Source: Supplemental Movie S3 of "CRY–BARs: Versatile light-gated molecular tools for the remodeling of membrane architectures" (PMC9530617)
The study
The authors fuse the I-BAR domain of MTSS1, which binds the plasma membrane lipid PIP2, to the plant photoreceptor Cry2, which self-associates in blue light. They express the fusions in cultured cells and neurons and test what blue light does to the protein and to the cells.

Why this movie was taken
It is the local-illumination test, alongside whole-cell illumination experiments. Live HEK293T cells express Cry2-mCh-IBAR and are filmed on a confocal microscope. The single grey panel is taken to be the mCherry signal, showing where the fusion protein is. Three numbered yellow circles at the start mark the regions given blue light (488 nm laser, 5% power); the pulse is applied at 4:00 min:s. The clock is in min:s and reads 29:00 in the last frame; the first frame has no clock. The frame interval is not stated and there is no scale bar.

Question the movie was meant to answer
When blue light is restricted to small regions, does the distribution of the fusion protein or the shape of the cells change, when, and is it different inside and outside the circles?

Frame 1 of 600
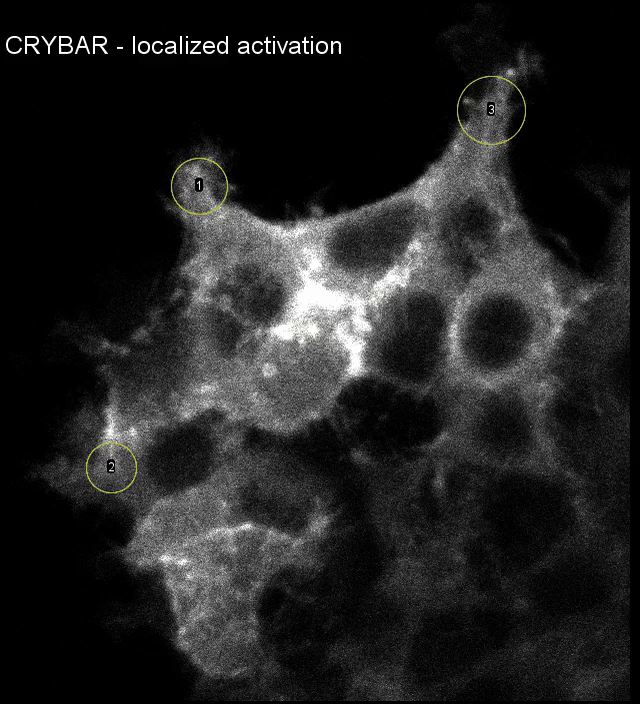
These HEK293T cells grow as a packed cluster and carry Cry2-mCh-IBAR, so the mCherry signal maps where the fusion sits. The MTSS1 I-BAR domain is a curved, positively charged dimer that binds PIP2 on the inner face of the plasma membrane. In other work, I-BAR domains favour outward-bending membrane, as in filopodia, and MTSS1 is linked to actin. Blue light makes Cry2 self-associate, which should cluster the I-BARs and raise their avidity for the membrane; Cry2 relaxes back over minutes in the dark. Light confined to three spots tests whether that response stays local.

Before the pulse, the fusion is mostly diffuse in the cytoplasm and largely excluded from the dark ovals that are probably nuclei. Expression varies between cells. Some fusion already marks membrane: cell borders and ragged, fine protrusions at free edges are brighter, so I-BAR probably binds PIP2 somewhat without light. The brightest patch, where several cells meet in the middle of the cluster, could be folded, apposed membranes or pre-existing aggregates. Circles 1 and 3 cover protrusions reaching into open space and circle 2 a thin outer margin, leaving most of the cluster as an internal comparison, though scattered light or diffusing activated protein could blur that boundary.

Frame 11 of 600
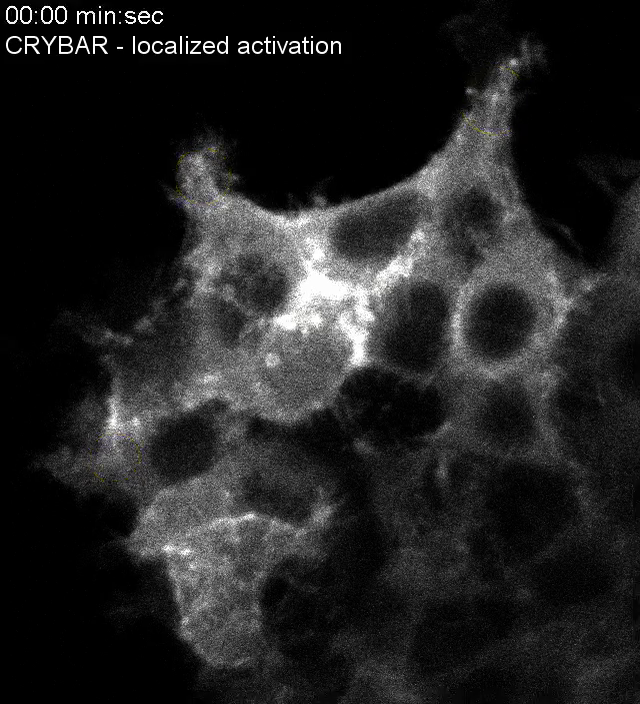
The system is at rest: the clock now starts at 0:00, with the pulse stated for 4:00, so Cry2 in these cells should still be mostly in its dark state, and the fusion has not visibly redistributed. The brilliant patch where several cells meet keeps its branched outline and the lone cytoplasmic spot below it persists, as do the dark, probably nuclear ovals. The whole picture jumps between the first image and this one, blank margin included, which is a change of image framing rather than migration; the circles should still refer to the same protrusions they were drawn on.

With the markers almost gone, the protrusions under regions 1 and 3 can be read properly. Both already carry uneven, beaded fusion with wispy tips, probably ruffled or filopodia-like membrane where I-BAR holds PIP2 without light. Bright dots there after the pulse will therefore count as a response only if they are new or clearly stronger than this baseline.

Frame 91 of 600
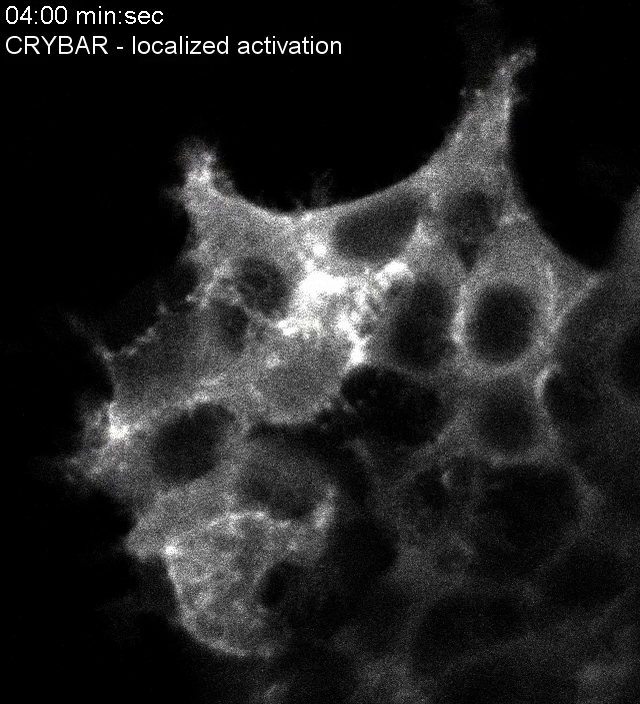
The three targeted spots begin to gain fusion together, while the rest of the cluster does not. Until 2:00 the fusion inside circles 1 and 3 is steady and region 2 creeps up by less than a tenth. At 2:30 all three step up by about 7-13% within one 30-second interval, against about 1% for typical unlit patches of the same size, and by 4:00 they stand roughly 18-25% above the start while typical unlit patches are unchanged. At region 1 a bright knot appears at the base of the protrusion, where the fusion had been even.

The on-screen blue-light label shows at 3:00 and 3:30 only, so the rise starts one image before the label and well before the stated 4:00. In the paper's local test on a neuron (Movie S8), also stated as 4:00, the circled regions likewise start brightening at 3:00, so the stated times probably don't mark the true onset. A simultaneous rise at three separate edges fits Cry2 clustering that raises I-BAR avidity for PIP2. Elsewhere the cells remodel slowly: the fuzzy left margin thins to a sharper, beaded edge and some borders on the right become crisper, through ruffling or a small focus change.

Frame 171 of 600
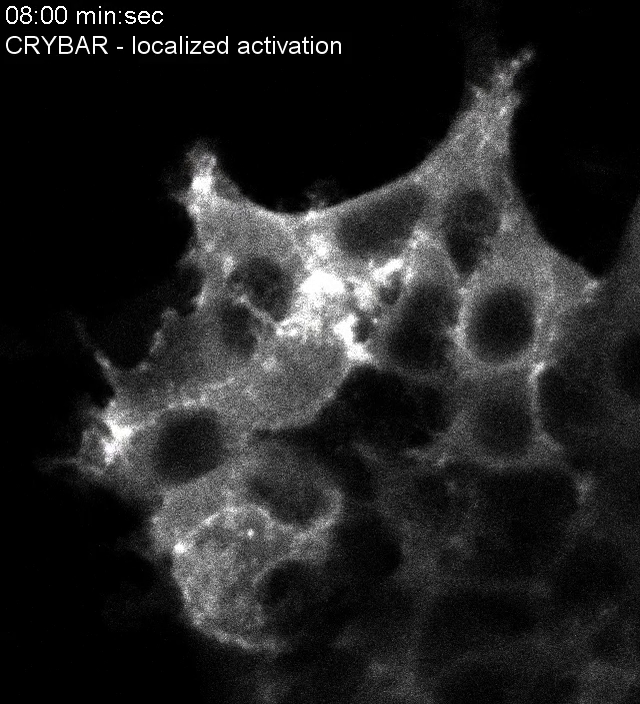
The fusion is gathering strongly at the illuminated edges and mostly there. By 8:00 the signal inside the three circles is about 30-45% above its starting level, while typical unlit patches show no net change, and at 6:00 the gain around each circle fades within about two circle radii. At region 1 it condenses into a brighter knot at the base of the protrusion. Beside region 2 it forms a larger, branched patch with folded edges, clearest from about 6:00. In the arm under region 3, even cytoplasmic signal gives way to streaks and specks. Light-clustered Cry2 raising I-BAR avidity for PIP2-rich membrane fits this, although membrane folding up would also concentrate signal.

Unlit areas change too, but without that shared gain: the thin margin above region 2 draws inward between its anchored points, borders on the right sharpen, and the lowest bright cell gains a small bright dot by 8:00. Between 6:00 and 8:00 the cell just above that one abruptly pulls in its pointed left corner; it lies near region 2, so ordinary retraction and some spread of activation both remain possible. Rounded dark gaps open in the central patch, favouring folded membrane over a solid aggregate. Cytoplasmic fusion remains plentiful, so recruitment is partial.

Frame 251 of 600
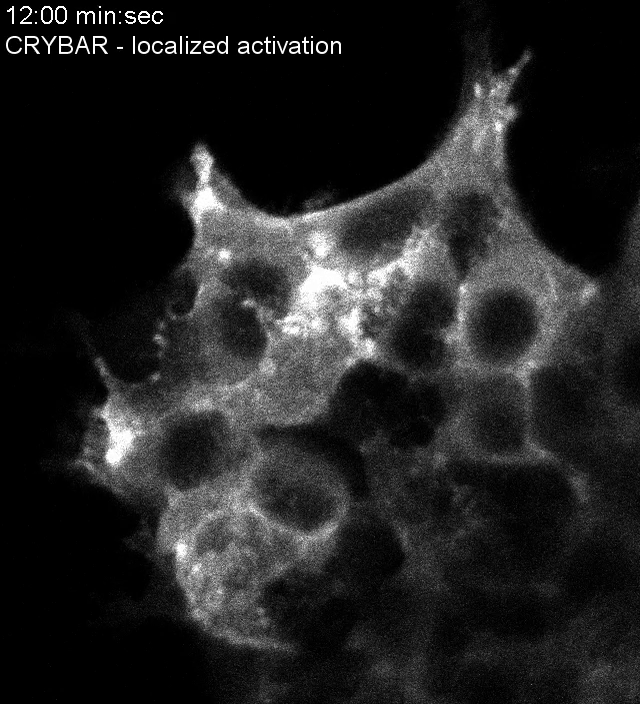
The fusion keeps consolidating at the targeted edges long after the pulse. The protrusion at region 1 narrows to a stalk with a dense base and tip, the ruffled patch beside region 2 compacts into a brighter mass by about 10:00, and discrete bright dots appear near the tip of the arm under region 3. Small Cry2 clusters dissolve within about ten minutes of darkness, but in strongly clustering Cry2 variants large ones lasted an hour or more (PMC5601944), so stable clusters may contribute. Retracting, folding membrane that holds I-BAR and PIP2 together, perhaps with actin, would also keep the deposits growing; the narrowing at region 1 favours a share for it.

Elsewhere the picture is mixed. The thin margin above region 2 dims and breaks into beads, like a sheet retracting from its attachments, and part of the central patch resolves into rounded granules, possibly vesicles or blebs. Some borders on the right soften, though a small focus change could contribute. The lowest cell's bright dot disappears by 10:00, so it is poor evidence for spreading activation.

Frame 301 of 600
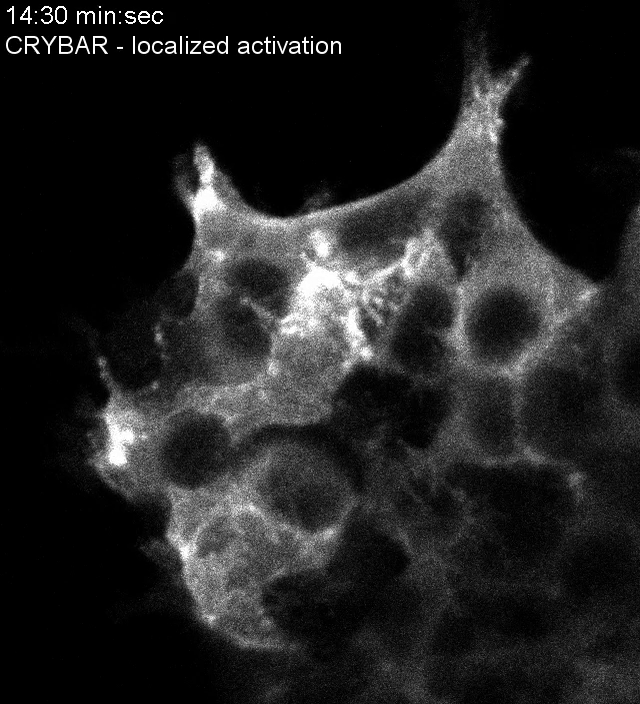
The unlit middle of the cluster, where cells touch, is now rearranging conspicuously. There the patch reorganises into bright strands crossing dark gaps, and around 13:30-14:30 they look like rungs between two thick borders. This probably reflects folded or finger-like contacts being stretched or opened as cells shift, with I-BAR outlining their PIP2-rich membrane. The "rounded granules" I suggested were vesicles or blebs now look more like parts of this meshwork, though vacuoles crowding the cytoplasm could leave similar gaps.

All three targeted edges stay enriched, with the fusion inside the circles still about 35-65% above the start while typical unlit patches are unchanged. The dense base at region 1 and the mass beside region 2 persist, while the outer loop and spikes around that mass shrink. At region 3 the dots near the tip fade, but a bright spot stays on the arm's outer edge and the arm narrows by about a fifth, so retraction may now be packing its membrane. The lowest cell also loses its mottling and draws in its left edge, so shape change isn't confined to the illuminated regions even though the shared gain in fusion is.

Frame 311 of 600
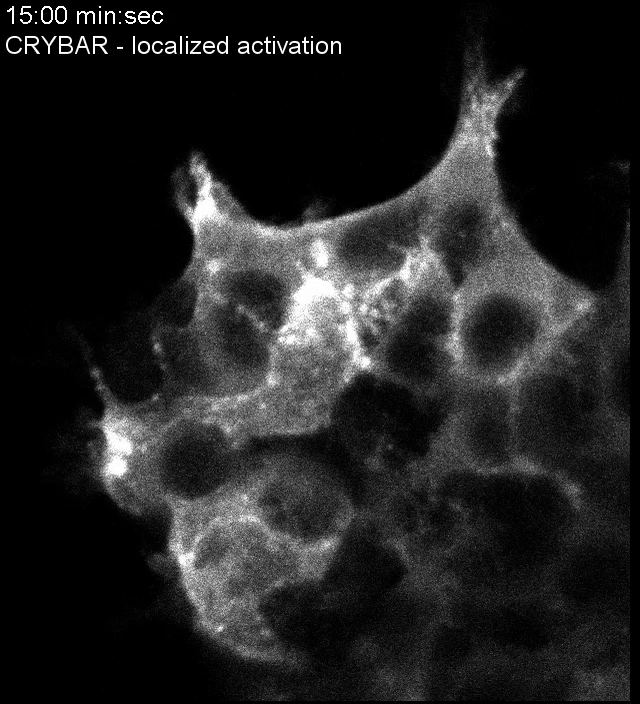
The unlit contact in the middle of the cluster is still highly changeable: within 30 seconds its last slanting strands give way to rounded, bright-edged beads and small dark pockets, while the thick border beside it persists. Finger-like folds between cells, cut across rather than along their length, would look like this, as would vesicles or vacuoles. My stretched-ladder reading is therefore less secure, and granules are possible again. The sudden shift of the whole cluster is a change of image framing, not cell movement; a small focus change could still contribute to the altered nuclear outlines below.

At the targeted edges, the fusion holds its pattern. Region 1 keeps its dense base, with a looser, loop-like tip, and the mass beside region 2 looks more compact. Region 3's arm has lost its tip dots but keeps a bright streak along its outer edge. Some eleven to twelve minutes after light, this persistence could reflect folded PIP2-rich membrane, long-lived Cry2 clusters, or both.

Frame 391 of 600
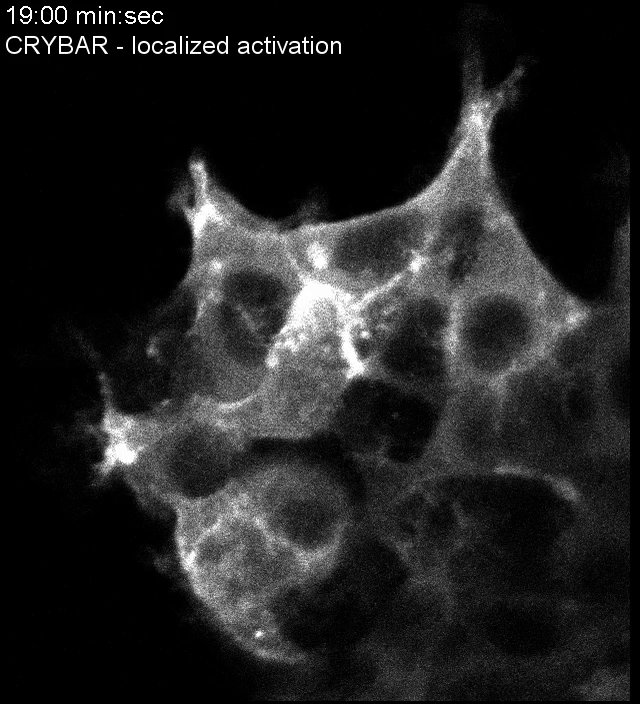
The unlit cell contacts in the middle of the cluster are tidying into straight, continuous borders. By 17:30 the fusion marks a thin line running from the brightest patch to a spot at its far end, while by 19:00 the beads beneath shrink to a few small rounded ones. Nearby, the patchy border below the left-hand nuclei becomes a smooth curve. Folded membrane pulled taut, probably by actomyosin, would do this, with the two apposed membranes adding their I-BAR signal, though a focus change could also reveal a border edge-on. The remaining beads sit apart from that line, so some may be vesicles.

The lit edges part ways in time. The bright deposits at regions 1 and 2 reach their greatest extent at about 15:00-16:00 and then ease back: region 1's loop fades on its outer side, leaving a stalk, and region 2 draws into a star-shaped knot with short spikes while the rounded margin below it recedes, consistent with retraction onto an anchored point. Region 3 instead reaches its strongest enrichment, with a bright patch where the arm forks at 17:30-19:00 as the arm narrows by about another quarter. Retraction packing membrane together could explain this late gain better than fresh Cry2 clustering. A dot also brightens in the unlit lowest cell by 19:00.

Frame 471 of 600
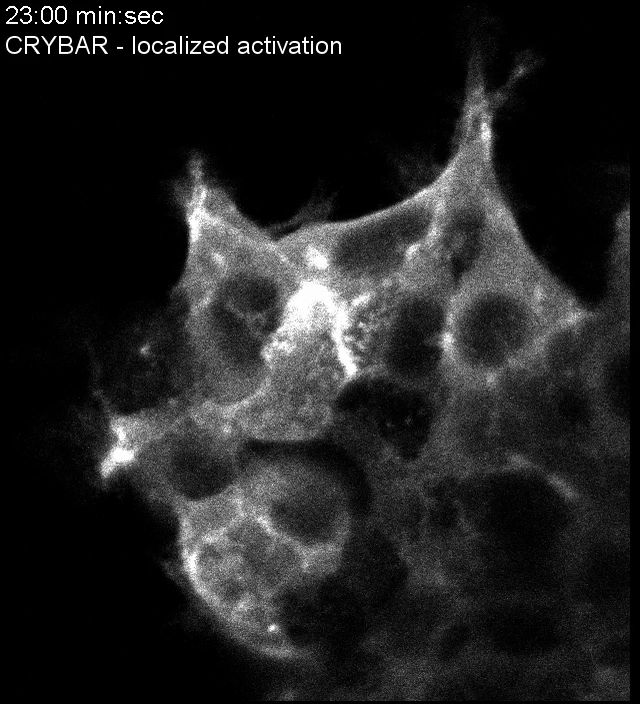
The unlit contacts in the middle of the cluster are loosening again. The line of fusion running from the brightest patch fragments from about 20:00 and is mostly gone by 23:00, while small beads crowd beside the persistent thick border. As it goes, another border, rising from its far end toward region 3's arm, becomes clearer. The straightening was therefore temporary, or different stretches of border are passing through focus. Uneven cell-cell contact or vesicles near it could explain the beads.

The targeted edges are easing. Region 1's dense base loosens into streaks and its stalk turns wispy; region 2's knot pushes out a thick, bright lobe by 21:00, then shortens again but stays bright; and the patch at region 3's fork gives way to a streak lower in the arm. From about 20:00 the average fusion in the circles no longer stands out from the scatter among unlit patches, so later changes can't be tied to the light. Meanwhile the unlit free edge between regions 1 and 3 extends a wispy, spiky protrusion, clearest from 21:30, with a fainter fan beside region 3's arm. I-BAR and actin could support such protrusions, but outside the circles and long after light, ordinary edge activity is at least as likely as spreading Cry2 activation.

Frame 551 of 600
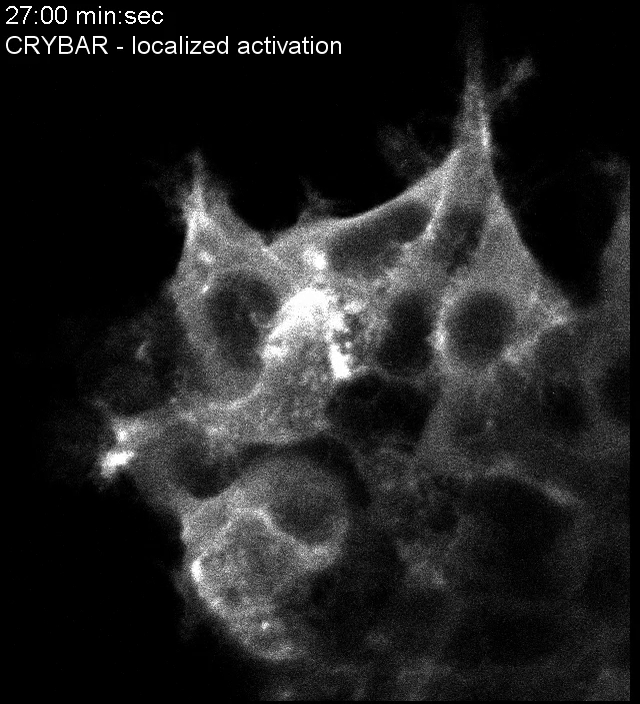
The unlit contact in the middle of the cluster is compacting. From about 25:00 the thick border shortens into a dense block at its lower end, and the beads crowd against it around small dark pockets while those farther away fade. Contracting, folding membrane would pack I-BAR and PIP2 this way, though clustered vesicles remain possible. Nearby, the border rising to region 3's arm sharpens into one long, smooth line, as a contact under tension or one turned edge-on would. In the cell to the left of the block, the strand dividing the dark oval mostly disappears, so this is probably one folded nucleus rather than two; a focus change could contribute.

At the free edge between regions 1 and 3, the protrusion shrinks to a small upright spike, while the fan beside region 3's arm becomes clearer from 25:30. These opposite fates suggest local protrusion and retraction rather than a spreading signal. Region 1's base keeps dimming and region 2's knot keeps shrinking, while a bright streak remains in region 3's arm. Some 23-24 minutes after light, the brightest spots at all three targeted edges still exceed anything there before it, so the deposits are fading only slowly.

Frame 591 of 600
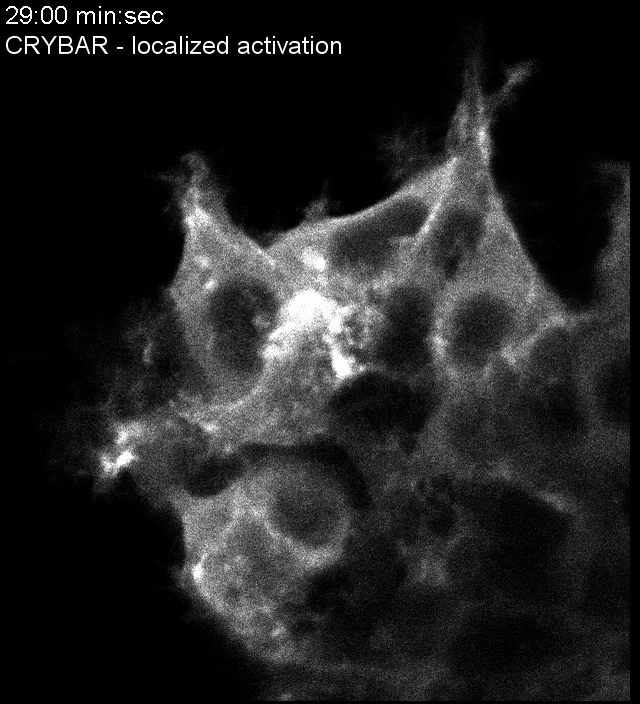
The targeted edges end the movie still changing shape, some 25 minutes after light. At region 2, the knot becomes a smaller, jagged, branched patch by 28:30, and faint feathery membrane shows more clearly along the margin above it. Region 1's tip curls into a small hook, and region 3's arm broadens slightly around streaks of fusion, probably from ruffling or folding of PIP2-rich membrane. The average fusion in the circles has returned to about its starting level or just below, but what remains is gathered into narrow spots brighter than before the light.

In the unlit middle, the dense block now tapers upward into the brightest patch, and the beads dim around their dark pockets. The lowest cell's dot fades too. Because several changes cluster around 28:30, a small focus change may contribute.

Taken with the joint rise at 2:30-4:00, these edges show a local light response that built up over minutes, peaked between about 15:00 and 19:00 and has partly declined. The shape changes of unlit cells are as large, so it is the early, shared gain in fusion, rather than remodelling as such, that marks the lit sites.

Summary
Cry2-mCh-IBAR links a light-driven self-associating domain to a domain that binds PIP2-rich, curved membrane. Clustering should therefore strengthen membrane binding, and PIP2 or actin remodelling could then change cell shape. Before the pulse, the HEK293T cells hold much of the fusion in the cytoplasm, but it already marks borders, ragged protrusions and a bright central contact. At 2:30 the fusion rises in all three circles at once, and by 8:00 they are about 30-45% above the start while typical unlit patches are unchanged. It condenses at the base of region 1's protrusion, in a branched patch beside region 2 and as specks in region 3's arm. The bright deposits at regions 1 and 2 are largest at about 15:00-16:00; region 3's is largest at 17:30-19:00, as its arm narrows. All then decline slowly, leaving small bright spots at 29:00. Meanwhile, unlit membrane retracts, extends spikes and rearranges at cell contacts. The cytoplasm keeps abundant fusion throughout, so recruitment is partial, and folding membrane probably adds to the bright deposits.

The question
Yes for the fusion protein, less clearly for cell shape. Fusion gathers at all three lit edges together, from 2:30-3:00, with no matching shared gain elsewhere, and at 6:00 the gain fades within about two circle radii (compare frames 51, 91 and 171). The rise starts one image before the on-screen light label (3:00-3:30) and before the stated 4:00; the paper's neuron test (Movie S8), also stated as 4:00, likewise starts at 3:00, so the stated times probably don't mark the true onset. Region 2 had crept up by under a tenth beforehand. Shape is less decisive: region 1's protrusion narrows to a stalk and region 3's arm thins, but unlit edges and contacts remodel as much (frames 301, 471 and 591). After about 20:00 the average in the circles no longer stands out. Small focus changes and the lack of a membrane reference or unlit control limit the comparison.

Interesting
The unlit central contact changes from strands at 14:30 to crowded beads around dark pockets at 23:00, then partly compacts by 29:00. It could be interdigitated membrane or clustered vesicles; I'm confident of the change, not its cause. Z-stacks with membrane and endosome markers, or correlative electron microscopy, would distinguish them.

A dark crescent above a lower cell is thin at 8:00 and wider by 14:30 and 23:00. Neighbours may be separating, or a weakly expressing cell may be entering the focal plane. Confidence is moderate that it widens, low on cause. An all-cell membrane dye, an extracellular dye and z-stacks would test this.

The lit deposits keep growing for more than ten minutes after the light and outlast it by over twenty. In the paper's whole-cell movies, edge clusters fade within about six minutes of darkness in one field (S2) but largely persist in another (S1A), and the neuron's local deposits don't fade over ten minutes. Small Cry2 clusters dissociate within about ten minutes, but in strongly clustering variants large ones last an hour or more (PMC5601944). Folded membrane trapping I-BAR and unusually stable clusters are both plausible, and this movie doesn't choose. Ratio imaging against a membrane marker, FRAP, and light-insensitive Cry2 or PIP2-binding mutants would separate these.

